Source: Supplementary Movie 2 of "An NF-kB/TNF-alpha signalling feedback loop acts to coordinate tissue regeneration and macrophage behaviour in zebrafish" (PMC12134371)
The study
The authors cut the tailfin of living, anaesthetised zebrafish larvae behind the notochord, film macrophages by time-lapse microscopy, and test what NF-kB and TNF-alpha signalling do in macrophage behaviour and fin regrowth.

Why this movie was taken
It is part of the basic description of the injury response, with no inhibitor mentioned for this movie. Macrophages are red (fms:gal4; UAS:NfsB-mCherry). Green is tnfa:egfp, a transgenic reporter of tnfa gene expression; a cell with both signals looks orange to yellow. The paper does not say what the green structures outside macrophages are. Single panel, injury at the bottom. The printed clock is hours:minutes, from 00:00 to 02:08 over 65 frames (about 2 min per frame); how long after the cut 00:00 falls is not stated for this movie. The larvae are about 3 days old according to the results (the methods say 2 days). No scale bar is visible.

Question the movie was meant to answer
Is the tnfa reporter active in macrophages after a tailfin injury, and if so, when, and where relative to the wound?

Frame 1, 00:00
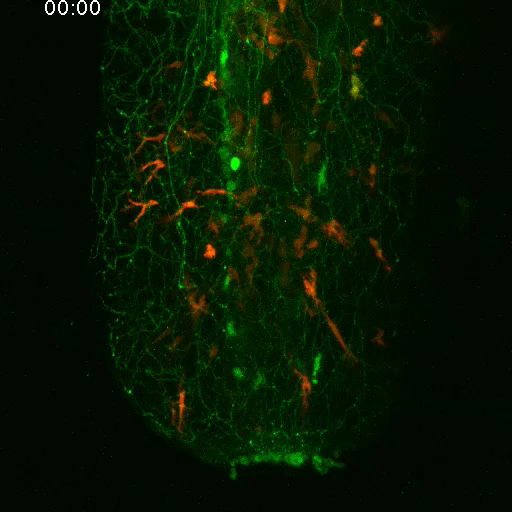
The larval tail fin, a thin double sheet of skin around a little mesenchyme, is patrolled by macrophages that crawl through the tissue and, in other wound studies, move toward damage signals such as hydrogen peroxide and chemokines. There they clear debris and can switch on tnfa, a cytokine that amplifies inflammation and also supports regrowth. The movie asks whether macrophages activate this gene here, and when and where relative to the cut. EGFP must be made and mature, and then persists, so the reporter lags behind transcription and integrates it.

At this point macrophages have not massed at the wound. mCherry-labelled cells are spread through the fin and around the axial tissue, some compact, many branched. The few nearest the cut are stretched roughly along the body axis, which would suit migration toward it, though one frame cannot show direction. Most look dominated by mCherry with little evident reporter; one cell far from the wound carries both signals, so activity there is not wound-restricted.

Reporter signal also marks a band at the cut edge, probably damaged or wound-margin epithelium, scattered rounded or elongated cells without mCherry, and a fine branching mesh that resembles sensory axons in the skin. Whether these truly express tnfa is unknown.

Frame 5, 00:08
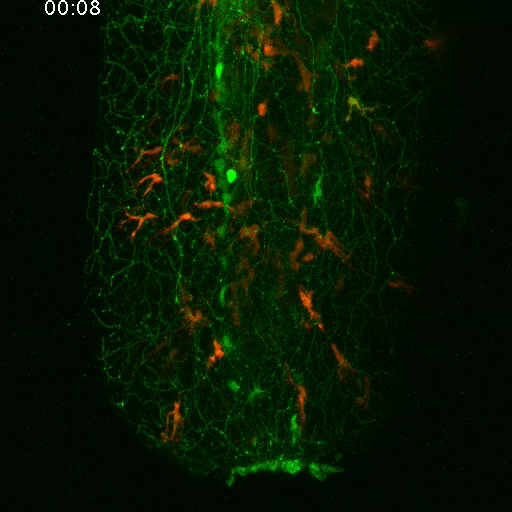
Some macrophages are now travelling toward the cut, whereas most hold position. Two compact mCherry cells near the midline cover long distances tailward in eight minutes, far beyond the slight drift of the whole fin, changing shape as they go; this suits fast amoeboid crawling, probably guided by wound signals. The branched cells in the fin fold barely move, so they may be resident macrophages, or even pigment cells, since fms promoters also label xanthophores in zebrafish. Recruitment is uneven: one mCherry cell heads toward the fin margin instead. The long stretched profile near the wound separates into two bodies, either two cells parting or one fragmenting.

The movers show no evident reporter, so migration does not require visible tnfa:egfp. The distant double-labelled cell extends branches but stays put. An elongated reporter-positive, mCherry-negative cell also crawls toward the cut, suggesting a leukocyte: perhaps a neutrophil, or a macrophage in which the Gal4/UAS transgene is silenced.

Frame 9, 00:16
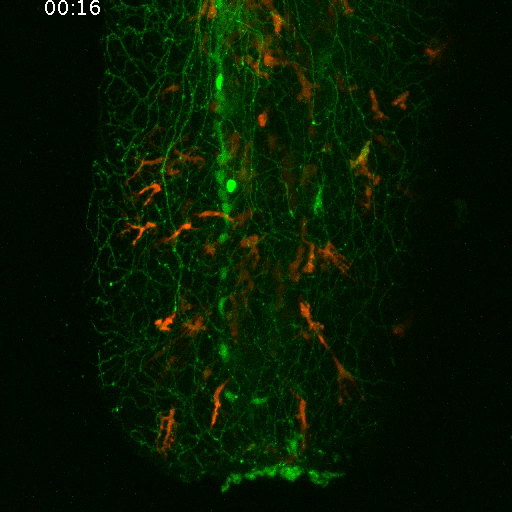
Recruitment continues, and the reporter-positive macrophage far from the cut has now joined it: after only extending branches earlier, it crawls tailward well beyond the fin's drift. A macrophage with mainly mCherry signal catches up with it, and the two now touch or overlap. Reporter-positive macrophages are therefore not committed to staying put, and tnfa:egfp state does not separate movers from non-movers here.

Movement is amoeboid and uneven. One compact macrophage passes across a stationary branched cell without visibly displacing it, alternately rounding and stretching, which strengthens the split between mobile and resident populations. The macrophage ahead of it first sidesteps across the midline, then elongates toward the wound, as if its polarity is repeatedly reset by local cues. A dim mCherry cell appears to reach the wound margin.

No macrophage clearly gains reporter signal, as expected if EGFP maturation lags. The stretched profile near the wound is bridged again, arguing against fragmentation; it is either one long cell or two in contact.

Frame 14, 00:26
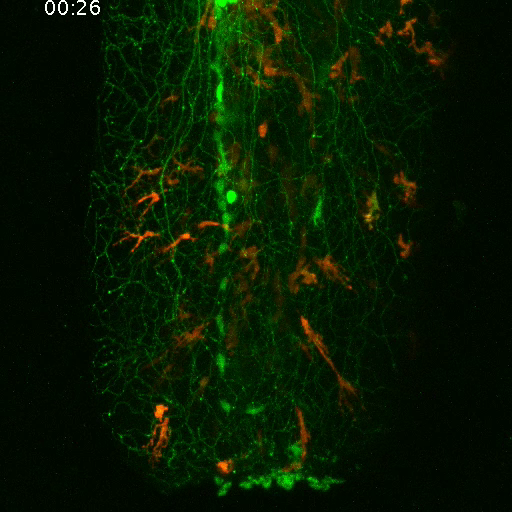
The first clear arrival at the wound is a macrophage with no evident reporter. The stretched mCherry cell near the midline covers most of the remaining distance within two minutes, turns broadside beside the cut, then becomes compact and stays there. This switch from running to holding probably reflects local adhesion, debris or saturating attractant, though uptake is not visible. A second compact macrophage zigzags tailward and stops against a stationary branched cell just short of the wound, so its guidance is noisier.

Along one fin fold, the reporter-positive macrophage keeps advancing; its mCherry-dominant companion separates and moves ahead, so their contact was transient and they did not fuse. More mCherry cells follow or appear in the anterior fin, suggesting wider recruitment.

At the margin, a reporter-positive cell without mCherry repeatedly changes shape, suggesting a live, motile cell, perhaps a leukocyte, distinct from the band. The newly arrived macrophage shows no clear reporter gain, which minutes at the wound would hardly allow.

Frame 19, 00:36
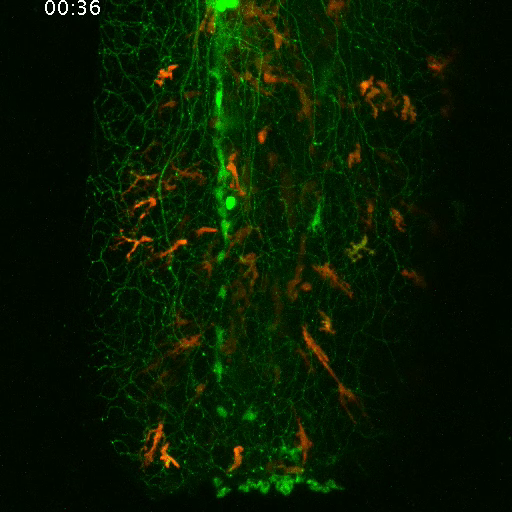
Recruitment is broadening into a loose stream: mCherry macrophages keep entering the fin from the trunk side. One runs tailward beside the midline, far beyond the tissue's drift, and another crawls into the opposite fin fold. Both have a reporter signal no higher than that of the stationary branched cells, about 0.3 of their mCherry signal, so migration starts before visible tnfa:egfp expression.

A second weakly reporter-positive macrophage emerges from the stationary group it has been moving within, stretches toward the cut, then shortens and slows. It is not the earlier companion, which stays nearer the fin edge. The original double-positive cell also advances. Both carry signal while distant from the cut, so contact with the wound cannot explain it; prior activation or an early systemic cue could.

The zigzagging macrophage did not stop for good at the branched cell: it backs away, returns and passes on the wound side, as if repolarising while searching. The first arrival stays near the cut, reshaping without clear reporter gain. At the margin, the mCherry-negative cell briefly overlaps a stretched mCherry cell, then spreads away, so their mixed signal was probably superposition, not induction.

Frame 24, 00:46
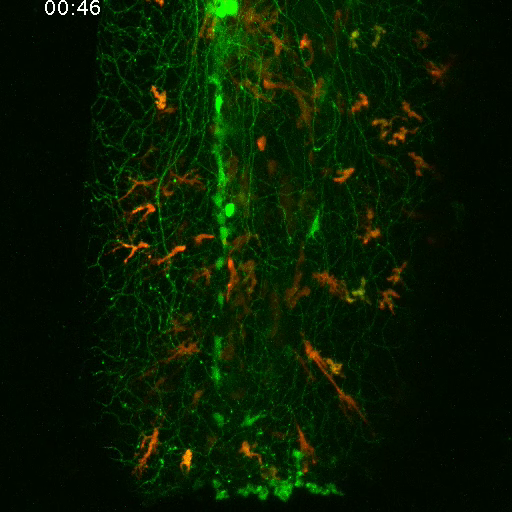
Recruitment now includes more macrophages that already carry tnfa:egfp signal: two small profiles with strong reporter relative to mCherry enter the anterior fin from the trunk side, perhaps two cells or one stretched cell that parted. Their signal far from the cut strengthens the case for activation before wound contact, though EGFP persistence hides when it began.

The original double-positive macrophage advances by repeatedly branching and stretching, then touches a stationary mCherry cell. The weaker one reaches the long stretched cell nearer the wound. Beside the midline, an mCherry macrophage slides over a rounded reporter-positive cell, elongates and runs on; the rounded cell keeps its signal and position, so the brief double signal was overlap, not induction or visible engulfment.

The zigzagging macrophage reaches the cut edge, lingers for several minutes, then backs off, so arrival is not necessarily retention. Its reporter has crept up, from about a third of its mCherry signal at 00:20 to nearly half, with mCherry steady: a first hint of tnfa:egfp switching on in a single cell. The first arrival still reshapes nearby, without convincing reporter gain. A mixed-signal patch at the margin may be overlap with reporter-positive wound-edge cells.

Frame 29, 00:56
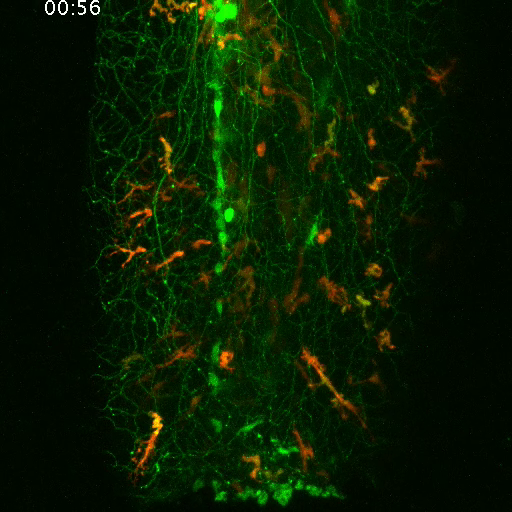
Macrophages are now raising tnfa:egfp as they are followed. In the fin fold, the macrophage that entered reporter-poor at 00:32 has gone from about 0.3 to 0.5 reporter relative to mCherry while still far from the cut; its mCherry has not risen, and stationary branched neighbours stay near 0.3. Near the wound, the zigzagging macrophage moves sideways onto a branched cell and then headward along it. At 00:54 it projects clear of that cell and is richer in reporter, so its gain is not overlap. The first arrival at the cut also shifts slightly toward reporter. Activation is therefore not tied to one place.

Already reporter-positive cells keep arriving too. The two small anterior profiles prove to be separate cells on different paths, and more double-signal cells enter from the trunk side. Reporter does not guarantee speed: the original double-positive macrophage mostly probes in place while mCherry neighbours move tailward.

The weaker double-positive cell flattens along the long stretched cell and slides woundward, perhaps guided by it or by the same tissue track. The midline runner, still reporter-poor, curls into a ring short of the cut; no cargo is visible. The mCherry-negative margin cell again crosses an mCherry cell and separates.

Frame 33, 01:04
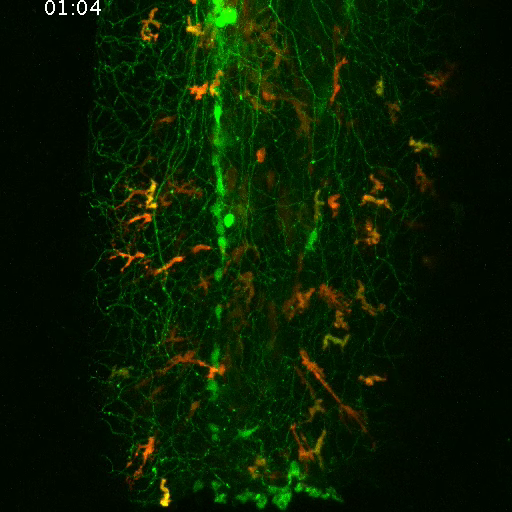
A macrophage that gained its reporter during the movie is now back at the cut. The zigzagging cell, which visited the edge around 00:40, turns tailward, slides along the branched cell, detaches and runs to the margin. Standing alone it is strong in both channels: since 00:20 its reporter has about doubled while its mCherry stayed level. The rise began before its first visit to the edge and continued after it, so wound contact was not the starting trigger, though local cues may add to it.

The reporter-gaining macrophage in the fin fold climbs in the same way far from the cut, reaching nearly 0.6 of its mCherry signal as it crosses stationary branched cells that do not change.

On the other side, weaker double-positive cells leave the long stretched cell and continue woundward; what looked like one cell shows two bodies, probably two cells following the same track. Others, including one of the small anterior pair, are still advancing, so reporter-positive macrophages near the wound reflect both arrival and activation.

The curled macrophage beside the midline uncurls, swings across the reporter-positive midline cells and touches a branched cell, which favours pausing and repolarising over engulfment. The motile mCherry-negative cell crosses an mCherry cell again and settles against the margin band.

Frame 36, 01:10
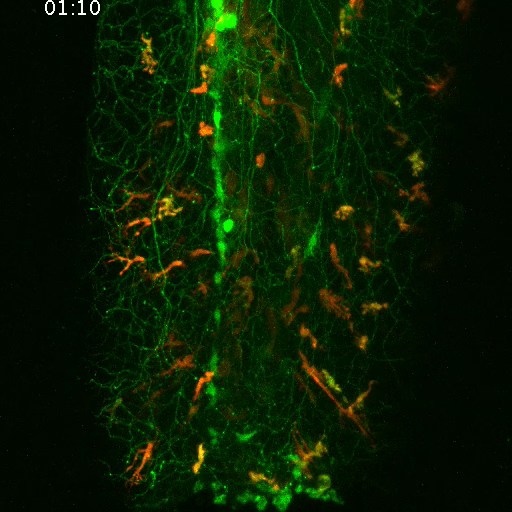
Double-positive macrophages keep converging on the wound, but reaching the cut does not hold them there. The strongly reporter-positive macrophage lingers and reshapes at the edge for about four minutes, then moves headward and toward the midline in the last two. It stays bright in both channels, so departing cells could carry the reporter away from the margin. Accumulation is thus a balance of arrival and exit.

The macrophage that was already reporter-positive at 00:00 now reaches the long stretched cell and glides along its flank, while another double-positive cell touches its far end. Repeated use of this route favours shared guidance, probably a tissue track or contact cues. The original cell's reporter has held at about 0.9 of its mCherry signal since 00:00, so it was switched on beforehand. Nearer the cut, one double-signal cell lengthens toward the margin, and a rounded one with faint mCherry of its own appears beside the band.

Farther forward, a weak double-positive macrophage slides past the elongated mCherry-negative cell and emerges with its own mixed signal, so the two did not exchange reporter. The formerly curled macrophage leaves the branched cell and elongates tailward, still reporter-poor. In the fin fold, the reporter-gaining macrophage keeps brightening.

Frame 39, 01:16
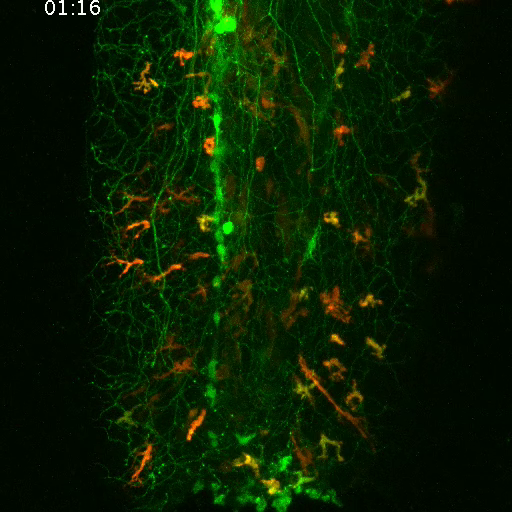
Near the cut, reporter-positive macrophages now search rather than simply arrive and settle. The strongest double-positive cell there runs sideways just inside the wound toward the midline. It meets a second double-positive macrophage that extends up from the edge. They touch briefly, then separate with the second back at the margin, so this looks like patrolling with contact repulsion, and no fusion. The weak cell beside the branched mCherry cell pulls clear and keeps its mixed signal, confirming that it carries its own reporter.

The long stretched cell is not a strict track: the original double-positive macrophage branches across it and emerges on the midline side, while its neighbours detach. Two of these become ring-like, probably curled or ruffling while repolarising, with no cargo visible.

Farther forward, the macrophage that has been gaining reporter leaves the fin fold and crawls sideways to the midline. Its reporter is now about 0.7 of its mCherry signal, twice the value at entry, with mCherry slightly lower than before. That is activation in a followed cell more than half the imaged fin away from the cut, so contact with the wound is not required; a diffusing or systemic cue is the likelier trigger.

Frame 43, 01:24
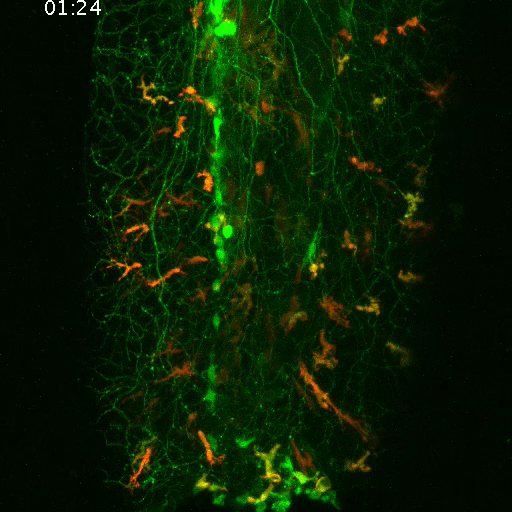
Reporter-positive macrophages are now building up at the cut, by arrival of cells already switched on and of cells that switched on along the way. The original double-positive macrophage, having crossed the long stretched cell, extends and then runs to just inside the wound within about four minutes, still carrying its signal. So a cell activated before the movie began takes nearly an hour and a half to reach the cut. By 01:24 several macrophages with both signals branch or flatten along the margin, one clearly separate from the mCherry-negative band. Close crossings there hide which cell is which, so richer signal in the crowd cannot be assigned to new activation.

Both ring-like macrophages return to the long stretched cell, one leaving its far end toward the wound while the other glides along its middle. Their uncurling supports repolarisation, and repeated use suggests guidance by contact or shared matrix.

Guidance remains imperfect, as another double-positive cell heads toward the fin edge. Farther forward, one slides along the elongated mCherry-negative cell and keeps its mixed signal, while mCherry-dominant macrophages continue tailward beside the midline. The reporter-gaining macrophage now overlaps the reporter-positive midline cells, so its signal cannot be read cleanly for the moment.

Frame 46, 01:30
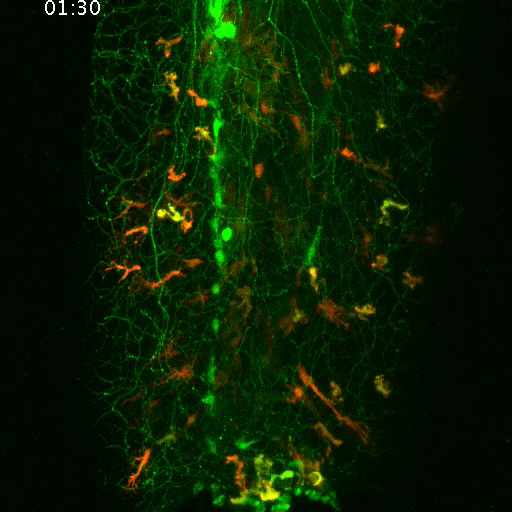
Near the cut, reporter-positive macrophages are now clustering instead of only passing through. The branched double-positive cells draw together into a dense group against the margin, and an mCherry-dominant macrophage that had been apart from them crosses over to join its edge. A double-positive neighbour also moves in from the flank, so the richer mixed signal there is at least partly crowding. Retention is incomplete, though: a weak double-positive cell pulls off a stationary mCherry cell beside the wound and moves inward and slightly headward.

Farther forward, the reporter-gaining macrophage stretches across the reporter-positive midline cells, then crawls out into the fin beside an mCherry cell. Clear of the midline it is among the strongest double-positive cells in the field. It entered at 00:32 with no more reporter than its stationary neighbours, so this is a followed switch-on of tnfa:egfp, far from the cut. In the opposite fin fold another macrophage has also grown richer, its reporter rising from about 0.7 to equal its mCherry signal since 01:04.

The double-positive cell that headed for the fin edge turns back tailward, probably repolarising. Traffic along the long stretched cell continues, with one macrophage leaving woundward.

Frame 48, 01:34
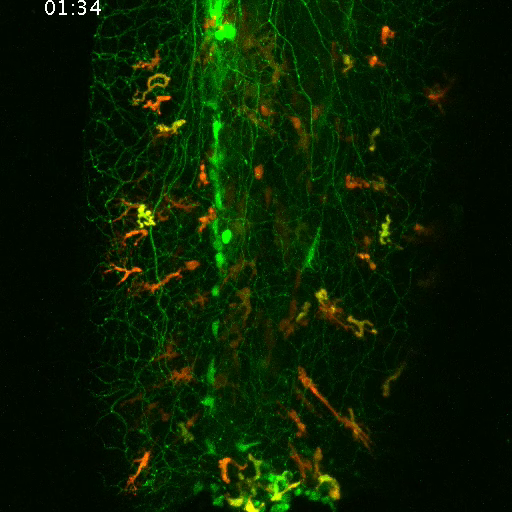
Macrophages at the wound now form a dynamic group rather than a fixed aggregate. The double-positive cells spread and entangle along the margin, while the mCherry-dominant cell that had joined them rounds up, then draws back into a hooked shape just inside the edge. It remains at the same low reporter level as stationary cells, so a few minutes of contact do not visibly induce tnfa:egfp, as expected if EGFP lags. Resupply continues: one weak double-positive macrophage glides to the far end of the long stretched cell, and another probably slips from beside it into the margin group.

Farther forward, movement is mostly sideways. Two double-positive macrophages and an mCherry-dominant one crawl from near the midline into the fin fold, while two mCherry-dominant cells go the opposite way. One of these had been touching the strongly double-positive macrophage, and they part with their signals unchanged. Opposite movements within one region point to local search or contact cues overriding any shared wound gradient. Reporter state still does not predict direction. Standing alone in the fin, the strongly double-positive macrophage has reporter about equal to its mCherry signal, three times its level on entry, so its gain was not midline overlap.

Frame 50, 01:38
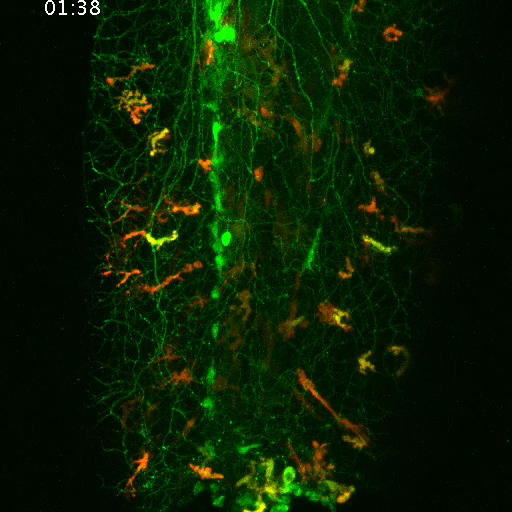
The macrophage group at the wound is still being remodelled by arrival and exit. The hooked mCherry-dominant macrophage leaves, stretching sideways just inside the cut and away from the cluster, and its reporter edges up to about 0.4 of its mCherry signal, perhaps the start of activation some ten minutes after it joined the group. Meanwhile another mCherry-dominant cell crawls in to join the branched cells beside the margin, and a weak double-positive macrophage approaches from the opposite flank. Cells low in reporter thus keep mixing with reporter-rich ones, so the wound population is heterogeneous.

Along the fin fold, one double-positive macrophage stretches tailward, then compacts and branches nearer the wound, while its weaker neighbour curls into a ring. Farther forward, the earlier ring-shaped double-positive cell opens and becomes highly branched against an mCherry-dominant cell, again favouring shape change during repolarisation over engulfment. The strong double-positive macrophage on that side moves tailward, then spreads toward the midline while touching a branched mCherry cell. These contacts produce no visible transfer of reporter.

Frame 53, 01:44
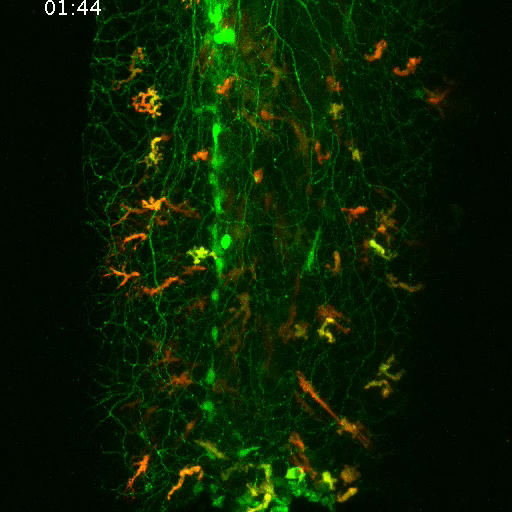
A macrophage that has been in the wound group is now switching on tnfa:egfp. The hooked macrophage stretches farther from the cluster, and its reporter climbs to about half its mCherry signal from a third ten minutes ago, with mCherry steady and a stationary branched cell nearby unchanged. It rises while the cell is free of its neighbours, so it is not overlap; wound-derived cues may drive it, but the movie cannot name them.

Contacts farther forward do not do this quickly. The strongly double-positive macrophage leaves the branched mCherry cell, crawls sideways to the midline and extends against reporter-positive cells there. On the other side, a mixed profile resolves into an mCherry-dominant macrophage and a more reporter-rich one that moves ahead tailward. The highly branched pair partly separates, then re-entangles, with two distinct signals.

Supply from the trunk continues as mCherry-dominant macrophages advance, one crossing the midline. Another weak double-positive cell sharpens in both channels together near the fin edge, so it probably moved into focus.

Near the cut, the margin group loosens into more separate cells. One weak double-positive cell climbs back headward onto the long stretched cell, so that route carries traffic both ways. The nearby ring opens into branches without visible cargo, again favouring repolarisation.

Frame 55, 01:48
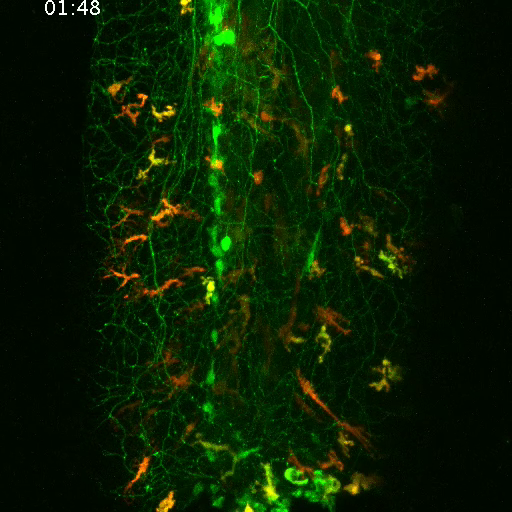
Reporter-rich macrophages keep migrating and changing shape. The strongly double-positive macrophage that reached the midline turns tailward and crawls alongside it, so its sideways excursion was a detour. The entangled pair farther forward parts cleanly, one reporter-rich and one mCherry-dominant, showing that prolonged contact neither fused them nor visibly equalised their signals. Two mCherry-dominant macrophages move onto the reporter-positive midline cells, where their mixed signal is probably overlap. Another macrophage crawls up to the elongated mCherry-negative cell.

At the wound, the hooked macrophage continues tailward along the side of the stump to the fin margin, away from the cluster, and its reporter keeps rising past half its mCherry signal. The weak double-positive cell on the long stretched cell slides off woundward again. Nearby, another weak one extends until it meets an mCherry-negative cell. Against the margin band, a rounded, strongly reporter-positive cell elongates, then curls again into a bright ring around a dark centre. It carries faint mCherry, more than the purely reporter-positive cells show, so it is probably a macrophage with high tnfa:egfp and dim mCherry, curled or holding a vacuole or unlabelled debris. Engulfment was not seen.

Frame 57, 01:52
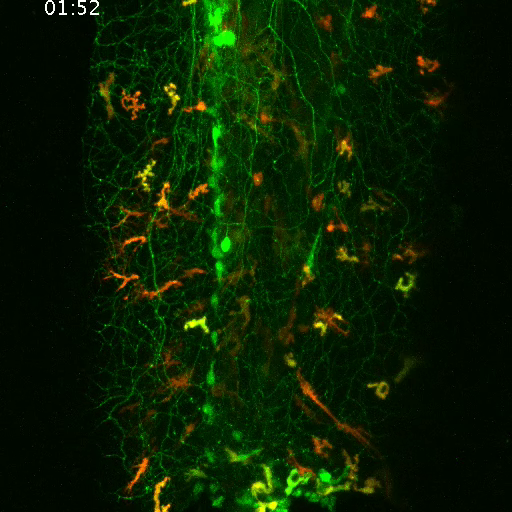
Macrophages keep dispersing off shared structures with their signals intact. The two mCherry-dominant macrophages lying over the reporter-positive midline cells crawl sideways into the fin and remain reporter-poor, confirming that their mixed signal was mostly overlap. By contrast, the strongly double-positive macrophage leaves the midline on a diagonal tailward path with both signals still bright, so its reporter is its own. Fresh mCherry-dominant cells enter from the trunk side, so supply has not ended.

Near the fin edge, a reporter-rich macrophage separates from its mCherry-dominant neighbour, hooks and curls into a ring as it moves tailward. Another double-positive cell backs headward onto a branched mCherry cell, so local contacts still interrupt the wound-directed flow.

At the margin, the bright ring-shaped cell compacts, then opens into an irregular loop within four minutes. That favours a curling, motile leukocyte, most likely a dim-mCherry macrophage, over a stable vacuole. Double-positive neighbours hook and stretch along the edge. The macrophage that left the group now lies at the side of the cut with reporter at 0.6 of its mCherry signal, nearly twice its level at 01:34, so activation continues at the wound.

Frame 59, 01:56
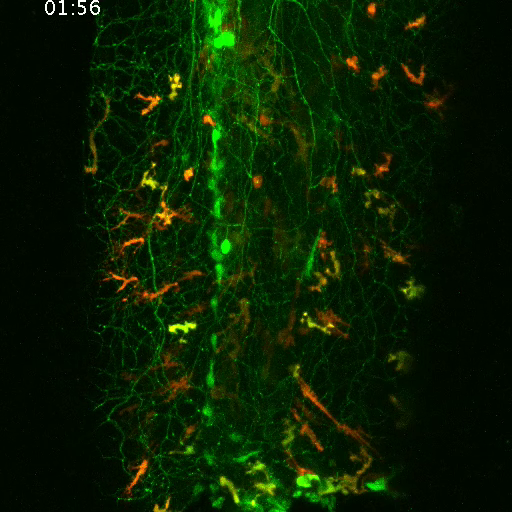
The wound margin is patrolled by a fast mCherry-negative cell as well as macrophages. This reporter-positive cell elongates and runs sideways along the edge, then compacts again, all in four minutes. Such speed and reshaping fit a motile leukocyte, perhaps a neutrophil, rather than epithelium. The neighbouring looped cell, which has faint mCherry and is probably a macrophage, closes into a solid body, which further weakens a stable vacuole. Just inside the cut, a double-positive macrophage parts from an mCherry-negative cell, both keeping their own signals.

Farther forward, another double-positive macrophage slides along the elongated mCherry-negative cell and apparently detaches, leaving it without mixed signal. The strongly double-positive macrophage has abandoned its diagonal tailward course and creeps away from the midline instead, so high reporter does not keep it wound-directed. By contrast, a weak double-positive macrophage stretches far tailward along the fin edge. Near the other edge, both ring-shaped cells open, and one fades in both channels while moving tailward, probably by leaving focus. The macrophage at the side of the cut holds its recently gained reporter.

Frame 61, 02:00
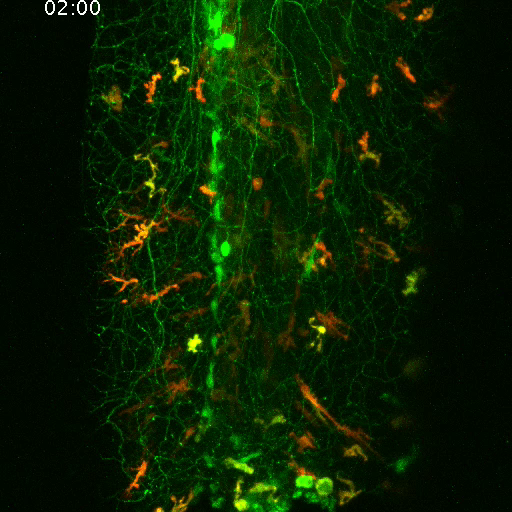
Macrophage polarity keeps resetting, even far from the wound. The weak double-positive cell I described stretching tailward along the fin edge retracts headward and becomes compact, so that extension was not sustained advance. The strongest double-positive macrophage swings back toward the midline, then rounds up slightly tailward, reversing its outward creep. An mCherry-dominant cell also crosses to the midline, with little reporter.

Double-positive macrophages converge on the elongated mCherry-negative cell and now lie along both its sides beside an mCherry-dominant one. Repeated visits suggest a local attractant or adhesive surface, though engulfment is not visible.

At the margin, a large rounded cell with both signals now stands out beside the compact, reporter-bright cell of faint mCherry. Its mCherry outlines a ring, so it is a macrophage. Rounding could reflect repolarisation, engulfment or stress; crowding hides its origin, so its reporter cannot be timed. The fast mCherry-negative cell leaves the edge and spreads headward, consistent with a motile leukocyte and showing that exit is not confined to macrophages.

